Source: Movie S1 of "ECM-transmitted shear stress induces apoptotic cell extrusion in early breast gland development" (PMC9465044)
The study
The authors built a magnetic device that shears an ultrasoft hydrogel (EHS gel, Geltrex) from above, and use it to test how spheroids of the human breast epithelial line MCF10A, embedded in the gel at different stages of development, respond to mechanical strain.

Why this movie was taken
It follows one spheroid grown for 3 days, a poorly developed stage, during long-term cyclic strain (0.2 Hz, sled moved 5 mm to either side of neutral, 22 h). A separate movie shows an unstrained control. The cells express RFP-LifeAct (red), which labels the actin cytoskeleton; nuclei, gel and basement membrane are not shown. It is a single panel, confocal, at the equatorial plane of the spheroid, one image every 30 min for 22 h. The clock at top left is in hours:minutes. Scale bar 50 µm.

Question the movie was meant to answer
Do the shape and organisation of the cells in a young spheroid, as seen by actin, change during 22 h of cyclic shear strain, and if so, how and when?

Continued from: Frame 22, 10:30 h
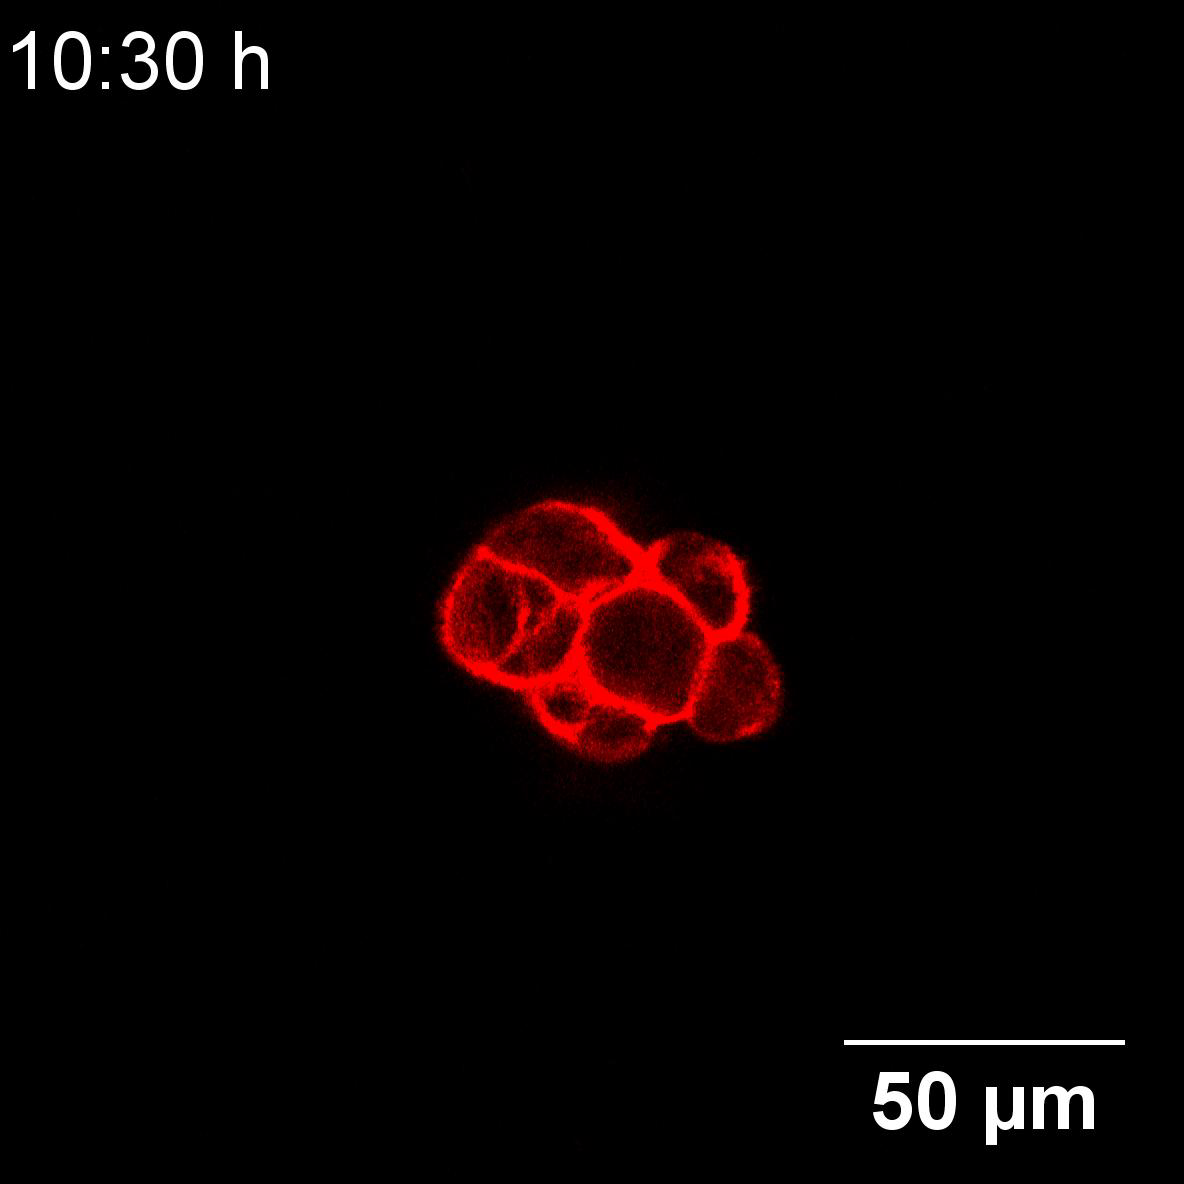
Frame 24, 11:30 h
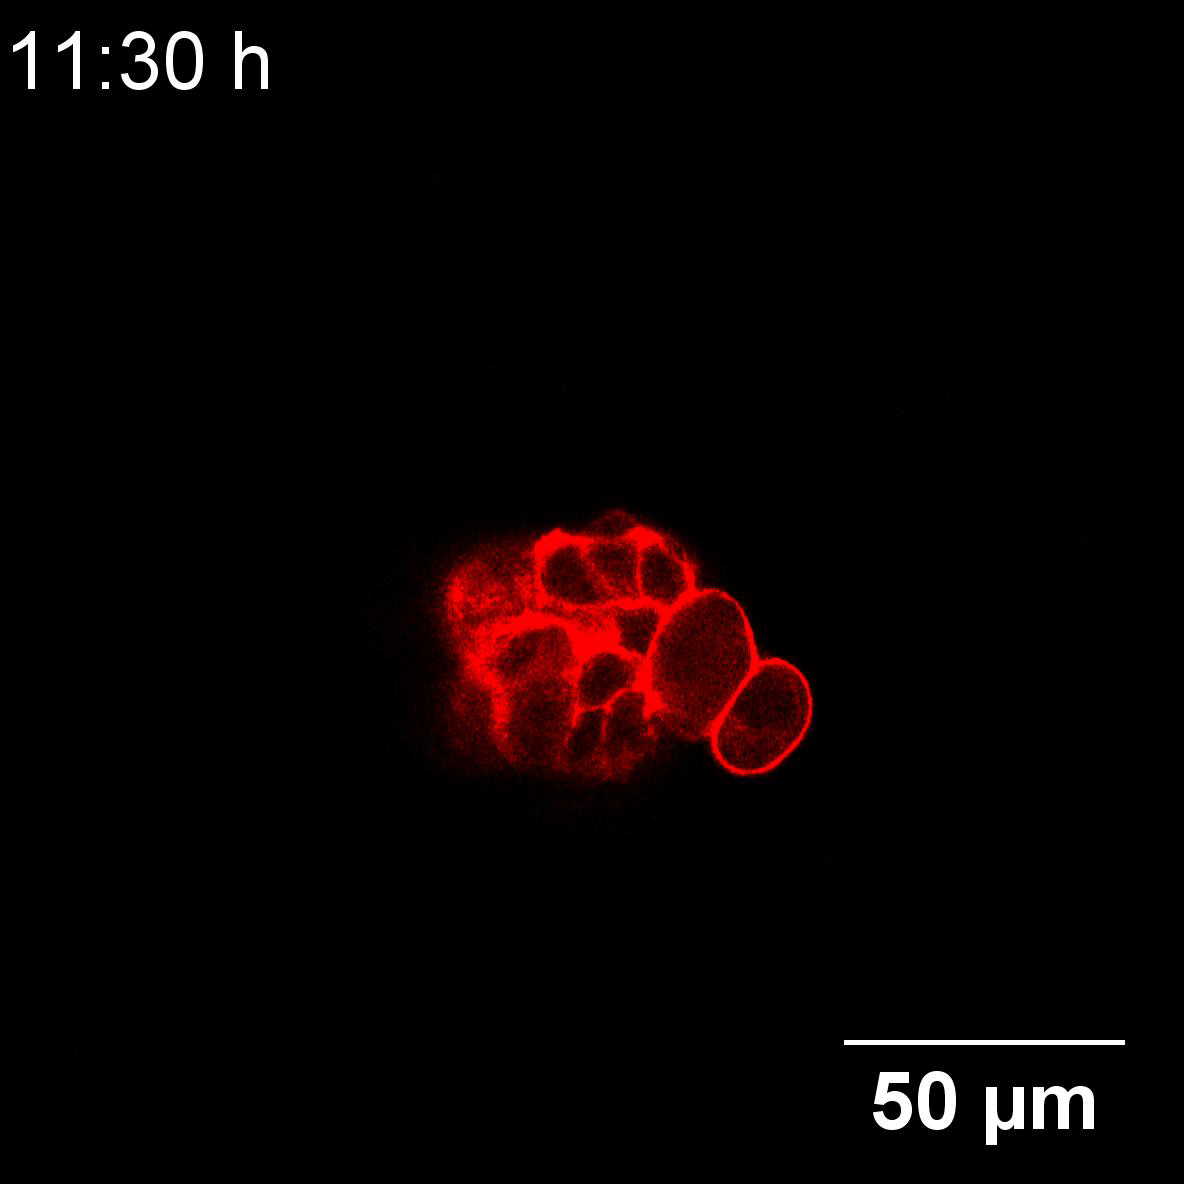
The spheroid begins to give up its compact form: two cells now project into the gel in single file, perhaps the start of extrusion. Up to 11:00 the large inner cell keeps its place among its neighbours, while the cells around it turn back counterclockwise by roughly 25–30°, reversing the earlier clockwise rotation. By 11:30 the inner cell is an oval of about 19 × 27 µm with free surface on both sides. The outer lobe, flattened against it at 11:00, rounds up and holds on by a contact of roughly 13 µm. The section lengthens to about 70 µm.

Both cells have thin, even LifeAct rims and no protrusions, so squeezing by neighbours or weakened adhesion explains their exit better than invasive crawling. Neither shrinks or blebs, so apoptosis is unsupported; mitotic rounding of the outer cell is possible.

The rest of the cluster shows small profiles and hazy, thick LifeAct, probably cortices cut obliquely after a tilt, which could exaggerate the exposure. Strain may contribute: the unstrained control sheds no cell in this period and stays a rounded cluster, though that is one spheroid.

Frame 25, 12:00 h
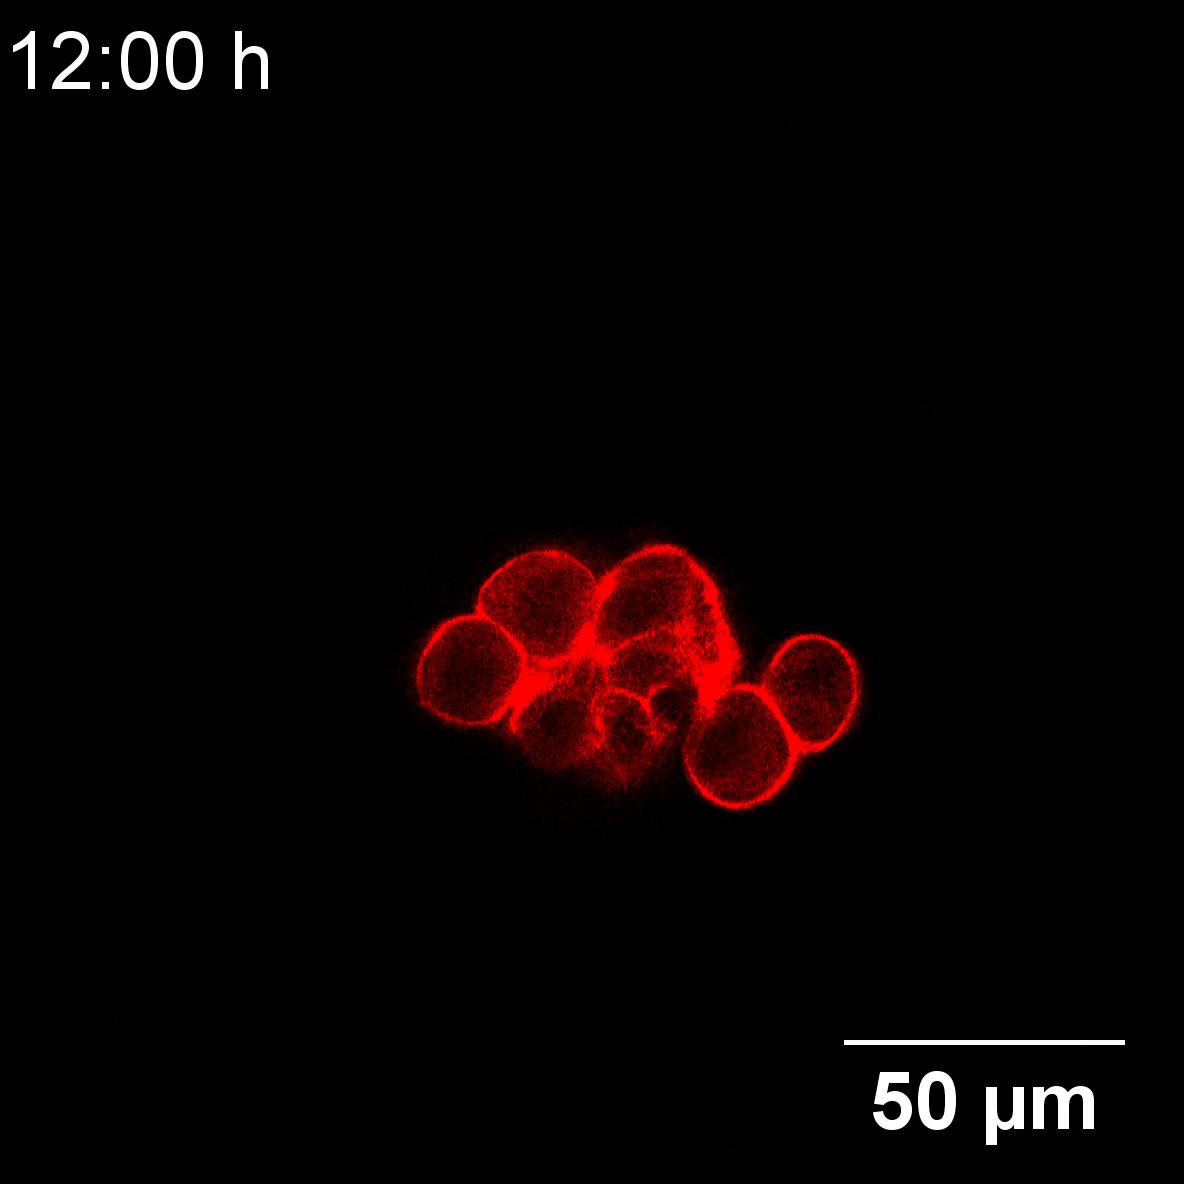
The spheroid is loosening at both ends: outer cells round up while actin-rich contacts at their bases still hold them to a smaller core. Its section lengthens from about 70 to 79 µm. If the projecting pair is the same two cells, the inner one shrinks from a 19 × 27 µm oval to a nearly round 19 × 21 µm profile, joined to the cluster by a narrow LifeAct-rich neck. The other swings around it by some 80° but keeps a contact about 13 µm long.

At the opposite end, two smooth cells of about 20 µm replace the hazy flank, so tilt may have revealed them. Their rounding suggests cortical tension now outweighs neighbour and matrix adhesion. Matching lobes make my reading of localised extrusion at 11:30 too narrow. None of these cells sends out protrusions, so invasive crawling remains unsupported.

The core's small compartments, down to about 8 µm, are probably grazed cells; fragments or cavities cannot be excluded. The role of strain remains unresolved without the control.

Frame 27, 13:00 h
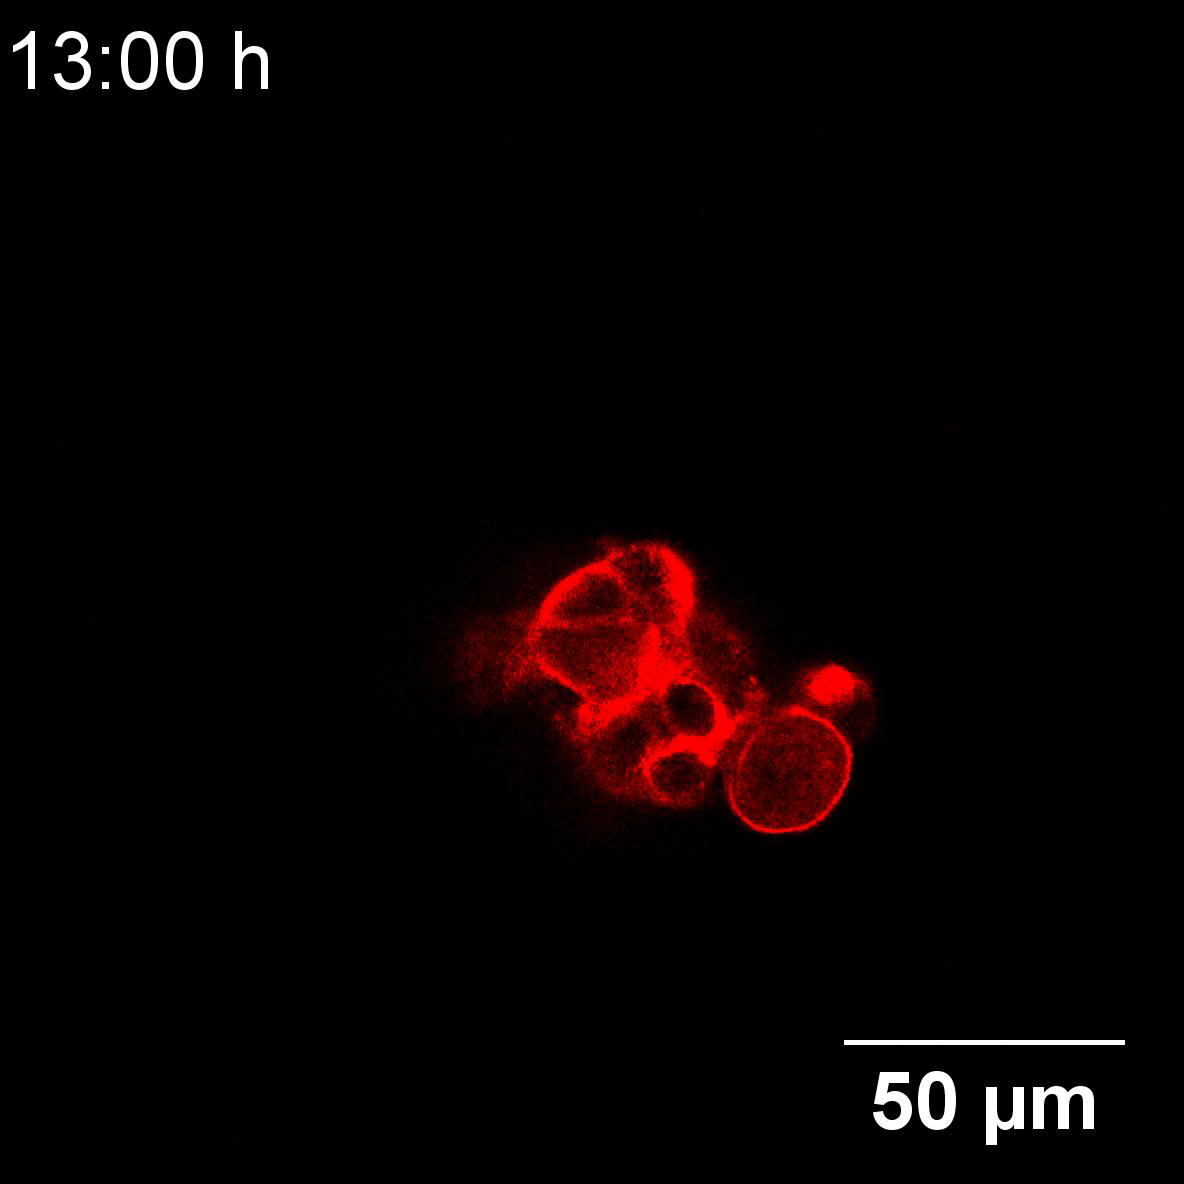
The young spheroid continues to loosen, and its projecting round cell is now barely joined to the core. At 12:30 a thick actin-rich bridge still tethers that cell; by 13:00 only a narrow, faint contact remains. The cell has become an almost perfect circle about 22 µm across with a thin, even cortex, suggesting that isotropic cortical tension dominates as neighbour adhesion weakens. Mitotic rounding remains possible, but no division is visible.

Its outer partner keeps a contact of about 11 µm at 12:30, then becomes a compact LifeAct patch roughly 9 µm wide above a faint outline. Leaving the plane with its cortex grazed would explain this; contraction during cell death is also possible.

The two opposite lobes first shrink, then give way to haze, so they have probably moved out of plane. Core LifeAct gathers into a star-like hub at 12:30, then redistributes around a larger, multi-cell profile. Two dark, actin-ringed compartments about 10 µm wide could be small cells or cavities, not proven lumens.

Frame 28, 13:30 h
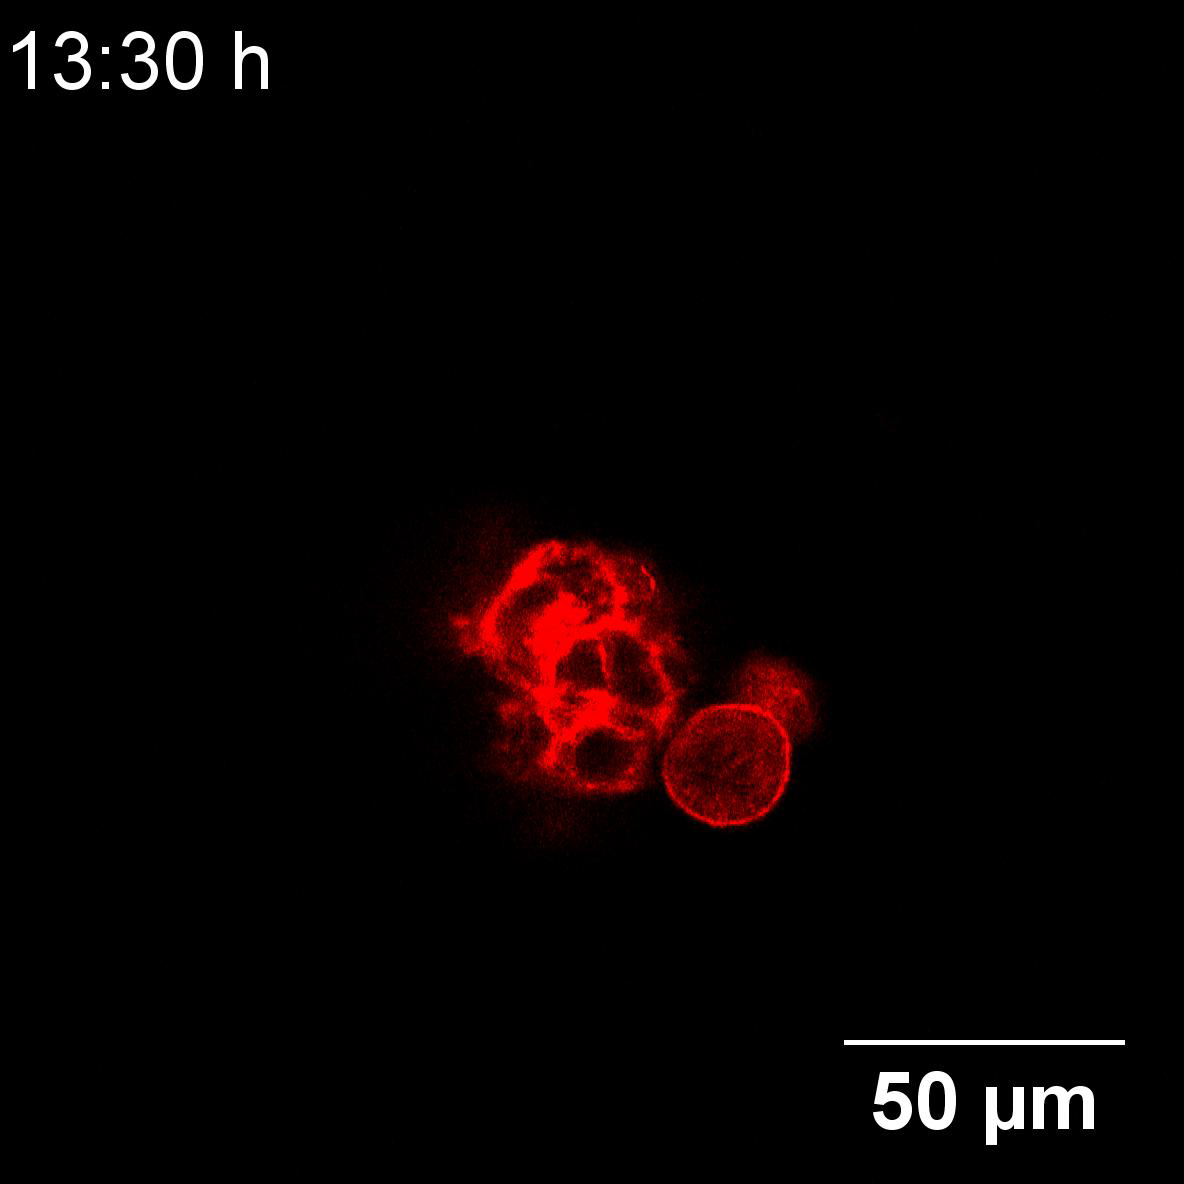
The spheroid core keeps reorganising its actin while the projecting round cell stays quiescent beside it. That cell remains about 22 µm across with a thin, even cortex, so there is no sign of division, blebbing or shrinkage. No actin-rich contact with the core is now clear in this plane. Yet cell and core shift together by roughly 11–13 µm, so a link outside the plane or the surrounding gel probably still carries them together.

The outer partner's compact LifeAct patch becomes a hazy, roughly 15 µm profile against the round cell. This favours a cell grazed near its surface and weakens the suggestion of contraction during death.

In the core, the large multi-cell profile gives way to a thick, irregular actin hub and a ragged outer edge with small knobs. Cortical contraction or tilt could explain both. Two dark compartments share a thin actin septum, with a third beyond; their interiors are dimmer than the round cell's, so cavities remain possible, as do low-expressing cells.

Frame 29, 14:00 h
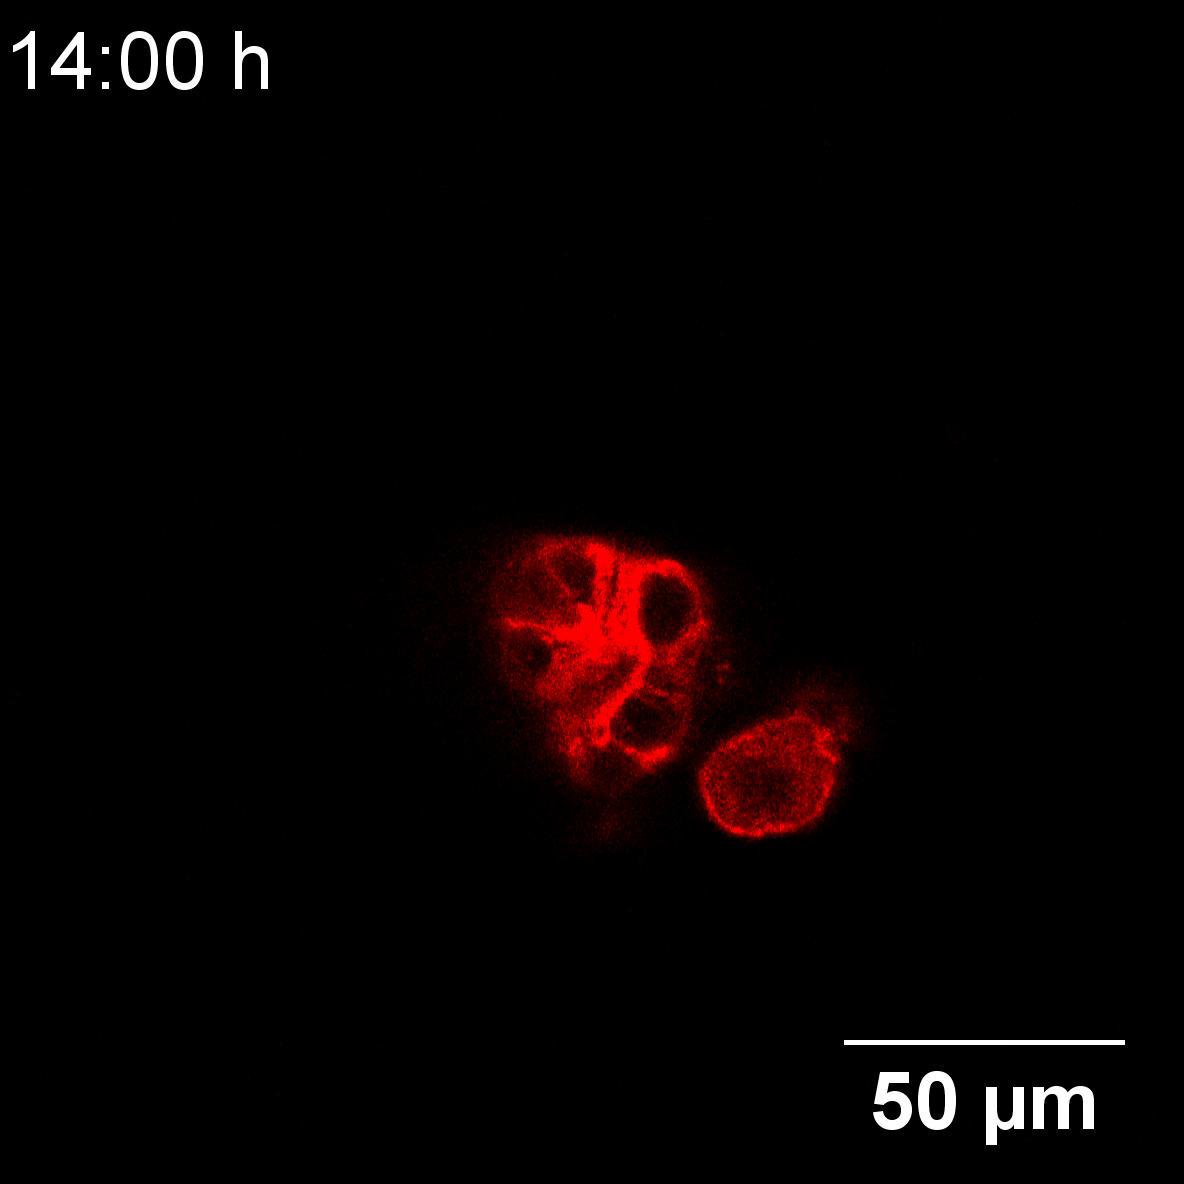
The projecting cell is now separated from the core in this plane, and its cortex is no longer quiescent. A gap of about 4–5 µm opens where the two almost touched at 13:30, with no LifeAct bridge across it, though a link above or below is still possible. The cell changes from a smooth circle to a blunt oval of about 24 × 21 µm. Its rim is broader and rougher, with small actin folds beside the fading partner. Uneven cortical tension or early ruffling could explain this, but a cut nearer the cell's surface would also thicken the rim. It shows no furrow, shrinkage or clear protrusion, so division, death and crawling remain unsupported.

The core gathers its actin into a thick central hub with spokes running between cells, and its knobbly edge smooths out. The dark compartments, about 10–12 µm wide, now lie around this hub at the periphery, which favours low-signal cell interiors over a lumen. Tilt probably contributes to this rosette-like view.

